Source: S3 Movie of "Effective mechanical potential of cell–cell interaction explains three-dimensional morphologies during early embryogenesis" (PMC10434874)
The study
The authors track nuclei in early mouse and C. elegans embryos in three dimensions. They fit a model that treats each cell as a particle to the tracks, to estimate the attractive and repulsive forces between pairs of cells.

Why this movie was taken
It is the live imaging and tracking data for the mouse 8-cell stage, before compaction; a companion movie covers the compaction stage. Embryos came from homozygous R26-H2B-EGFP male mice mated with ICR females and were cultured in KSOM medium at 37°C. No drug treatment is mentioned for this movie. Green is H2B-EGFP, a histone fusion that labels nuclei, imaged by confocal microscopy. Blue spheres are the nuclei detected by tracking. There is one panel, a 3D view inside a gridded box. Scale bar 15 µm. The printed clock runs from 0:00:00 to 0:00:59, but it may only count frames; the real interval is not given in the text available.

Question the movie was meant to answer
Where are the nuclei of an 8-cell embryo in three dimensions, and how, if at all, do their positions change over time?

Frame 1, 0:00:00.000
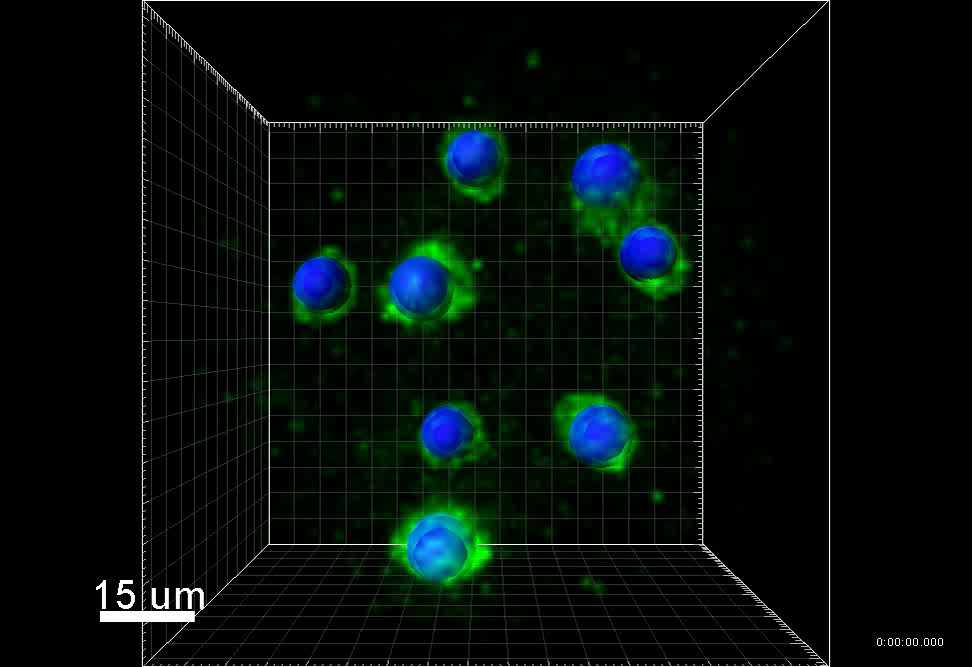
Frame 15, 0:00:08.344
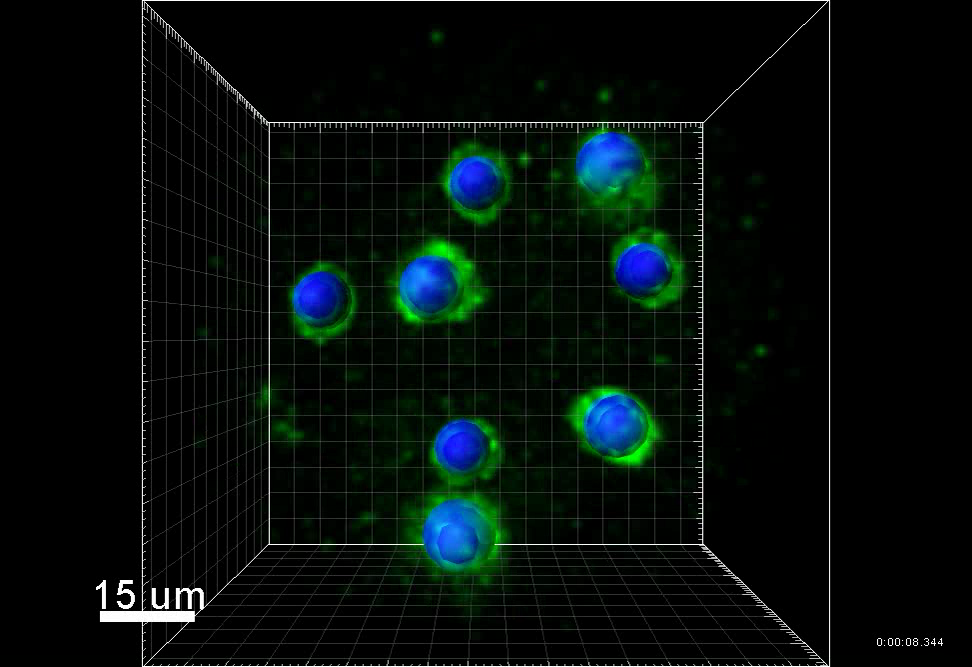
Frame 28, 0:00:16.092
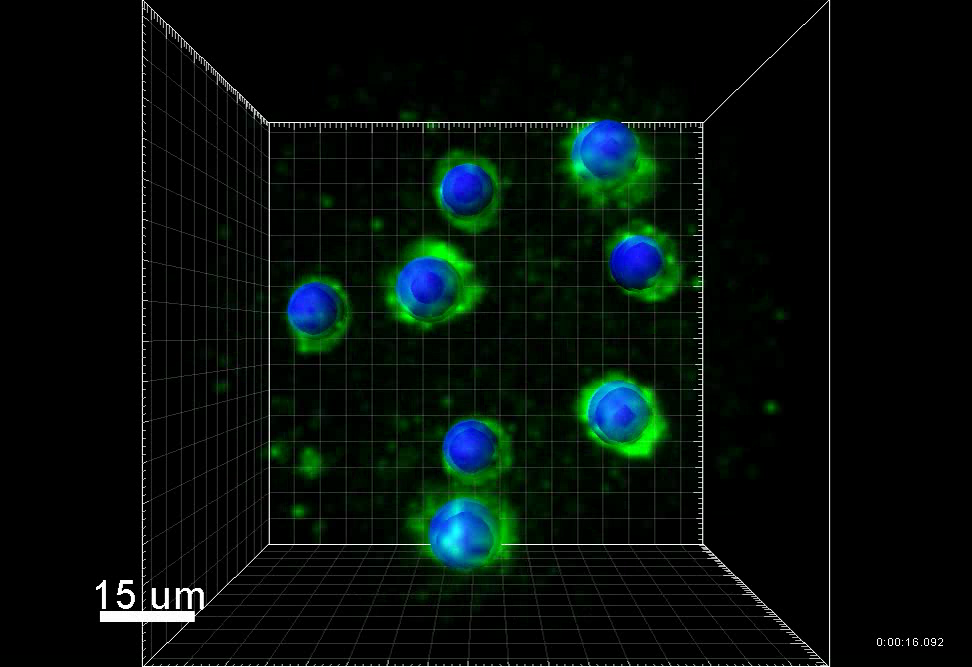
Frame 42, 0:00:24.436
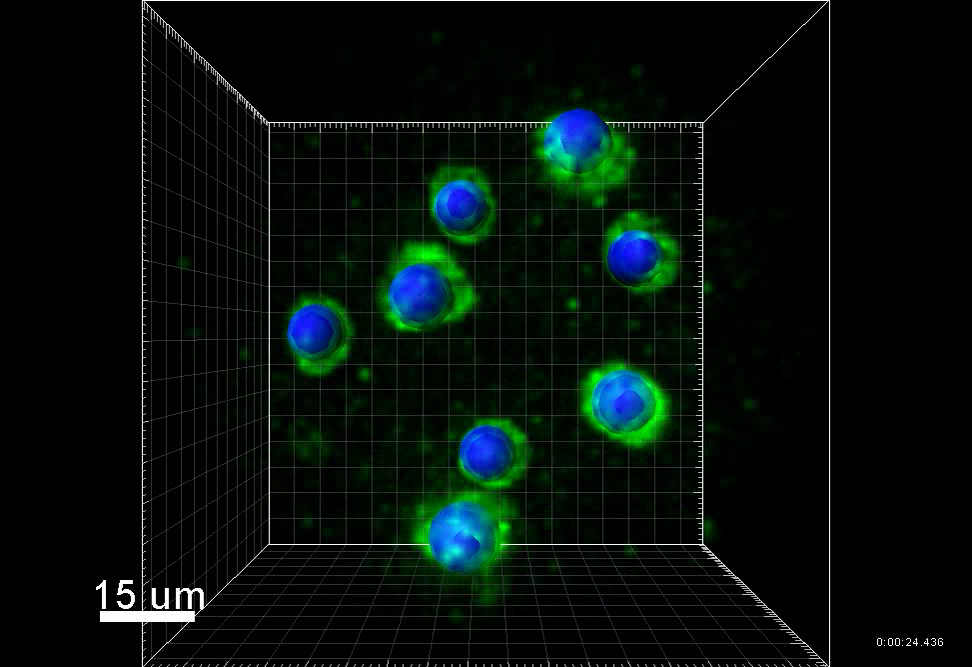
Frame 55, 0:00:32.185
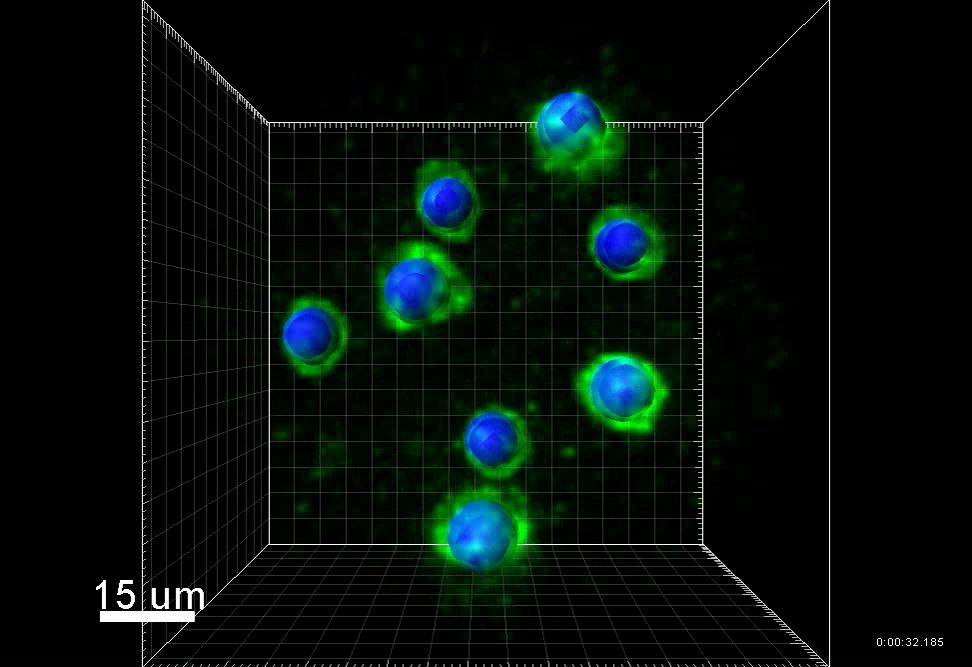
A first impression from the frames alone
Two crossed rhombi shift relative to each other, a possible move toward a D2d-like packing. Each quartet forms an elongated rhombus, the near one longest from top to lowest nucleus and the deep one from far-left to upper-right. These long axes cross at about 60 degrees at the start and nearer 70 at the end by rough reading. The centroids of the quartets also come closer into line, mostly tilt. At the end the eight nuclei read as four near-deep neighbours: top/upper-left, left-centre/far-left, right/upper-right, lowest/lower. All four pairs look closer in projection than at the start. A snub-disphenoid (D2d) packing of eight spheres, seen along its symmetry axis, has such crossed long axes, at 90 degrees. The notes saw unequal turning but did not link it to packing geometry. Inference: the unequal turning could be a slow topological adjustment between cell layers, hidden under whole-embryo rolling. Perspective and tilt could also make part or all of it.

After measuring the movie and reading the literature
Eight-cell mouse embryo shifts partway toward compact packing
In one eight-cell mouse embryo filmed for about three hours, the nuclei mostly rolled together but also shifted by about 4 µm relative to each other, ending closer to, though still far from, a compact symmetric arrangement of eight balls, and not by way of the two crossed layers first described.

This rests on one embryo, with no membrane label and no independent repeat, so contact changes and causes are untested. What can be measured is where eight of eight nuclei went over about three hours (60 volumes).

Mostly they rolled together, as the paper says floating embryos do. Beneath that lies a smaller change of arrangement. I recovered 3D positions from spot position and size and checked depth against force-map movie S5, which proved to be the same embryo from another side with rotation removed. A 25° rotation accounts for most displacement, leaving 3.9 µm rms. The crossing angle rises from 59° to 67°, in the image and in 3D, where rolling predicts under 61°. The observation stands and the reader's first refutation fails.

The visual impression still misleads. All four near-deep pairs shrink in the image, but only one of four, right/upper-right, clearly closes in 3D. The largest approach, 46 to 38 µm, is inside the deep quartet, and the top nucleus moves away from two neighbours.

The packing idea is partly right. Deviation from the snub disphenoid falls from 8.9 to 5.6, and falls in five of five reconstructions. None of 400 random displacement sets, nor of 400 also forced to the final roundness, falls as far. But the reader's quartets are not the two halves of that packing: that assignment scores 31.5 falling to 25.1, while the fitted halves mix near and deep nuclei. Nor do the two signals coincide in time: deviation falls mainly at volumes 14-35, the angle rises mainly after about 40.

Several results limit the claim further. The end state is far from ideal D2d and near the best of 25 random spaced sets. A bicapped trigonal prism is nearly tied, and the cube improves more in absolute terms; the random null was not run for these shapes. One expected neighbour pair stays 47 µm apart. General rounding therefore remains a serious rival, about 30%.

A simple account is available: generic pair attraction, started from the first positions, ends in an exact snub disphenoid and gives 5.1-5.8 at the observed size of movement. This fits the compact aggregate simulated in Fig 6, but attraction as cause is inference, and nuclei may have moved within cells.

The parts of the paper read (Figs 5, 6, S9, S1 Text sections) do not report this; Figs 7, 8 and others were not opened. Convergence of 8-cell embryos to a preferred topology is, from memory only, already published. This is a modest single example of a probably known behaviour.

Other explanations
1. One rigid rotation plus perspective explains everything. For: 25° of real rolling, most displacement, much of the apparent pairing. Against: predicts 60.6° not 67.5°, leaves 3.9 µm rms. Under 5% as the whole story.
2. General compaction or rounding without preference for D2d. For: cube, antiprism, trigonal prism also improve, the cube by more; extents go 11.0/16.5/19.8 to 11.6/16.0/18.9 µm and radius of gyration 28.1 to 27.3 µm. Against: deviation still falls after extents are equalised, 6.5 to 3.9; rounding alone gives -0.64; capped pentagonal bipyramid worsens 8.8 to 10.0 in the two-view fit (flat, 10.0 to 9.9, if depth is shrunk by 15%). About 30%.
3. Nuclei moving inside cells. Untested, no membrane label. About 15-20%, may coexist.
4. Depth reconstruction error. For: shading changed fitted radii by up to 2.8%. Against: raw depths and depth rescaling 0.85-1.3 give the same direction. Under 5%.
5. A real neighbour exchange. For: upper-right/lower comes from 46 to 38 µm; shortest pairs matching snub edges go 16 to 17 of 18. Against: distance is not contact and the other expected exchange does not occur. Cannot tell.

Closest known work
Nearest opened: PMC10434874 (source; searched passages, supplement, Figs 5, 6, S9). Same embryo; says pair attraction builds a compact 8-cell aggregate and that embryos rotate. Left as new: the rotation-free change in this embryo, measured against named packings over time.
PMC7864451 (opened by keyword): simulations of blastomeres settling into set packings in a shell, tetrahedral for mouse; same idea, 4-cell stage, simulation rather than an 8-cell time course.
PMC7561472 and PMC2781390 (search abstracts only): blastomere geometry/YAP at compaction; 8-cell spindle orientation. Neither abstract reports a packing trajectory.
Lead from memory, NOT verified: Fabrèges et al., Science 2024 (Hiiragi lab), 8-cell mouse embryos converging to a preferred topology. Three searches did not return it. If recalled correctly, the general phenomenon is already known and only this single example is new.

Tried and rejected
Mask-area diameters rejected because shading elongated the masks (aspect up to 1.2); replaced by circle fits and a two-view fit. A single fixed S5 camera rejected (21.9 px rms) because S5 has rotation removed; per-time rotation reaches about 26-30°. Near/deep quartets as D2d halves rejected (31.5 to 25.1). Seven-shell-plus-centre, hexagonal bipyramid and bicapped octahedron fit poorly; capped pentagonal bipyramid fits well at the start (8.8) but not at the end (10.0). Cube improves most in absolute terms but ends at 9.5.

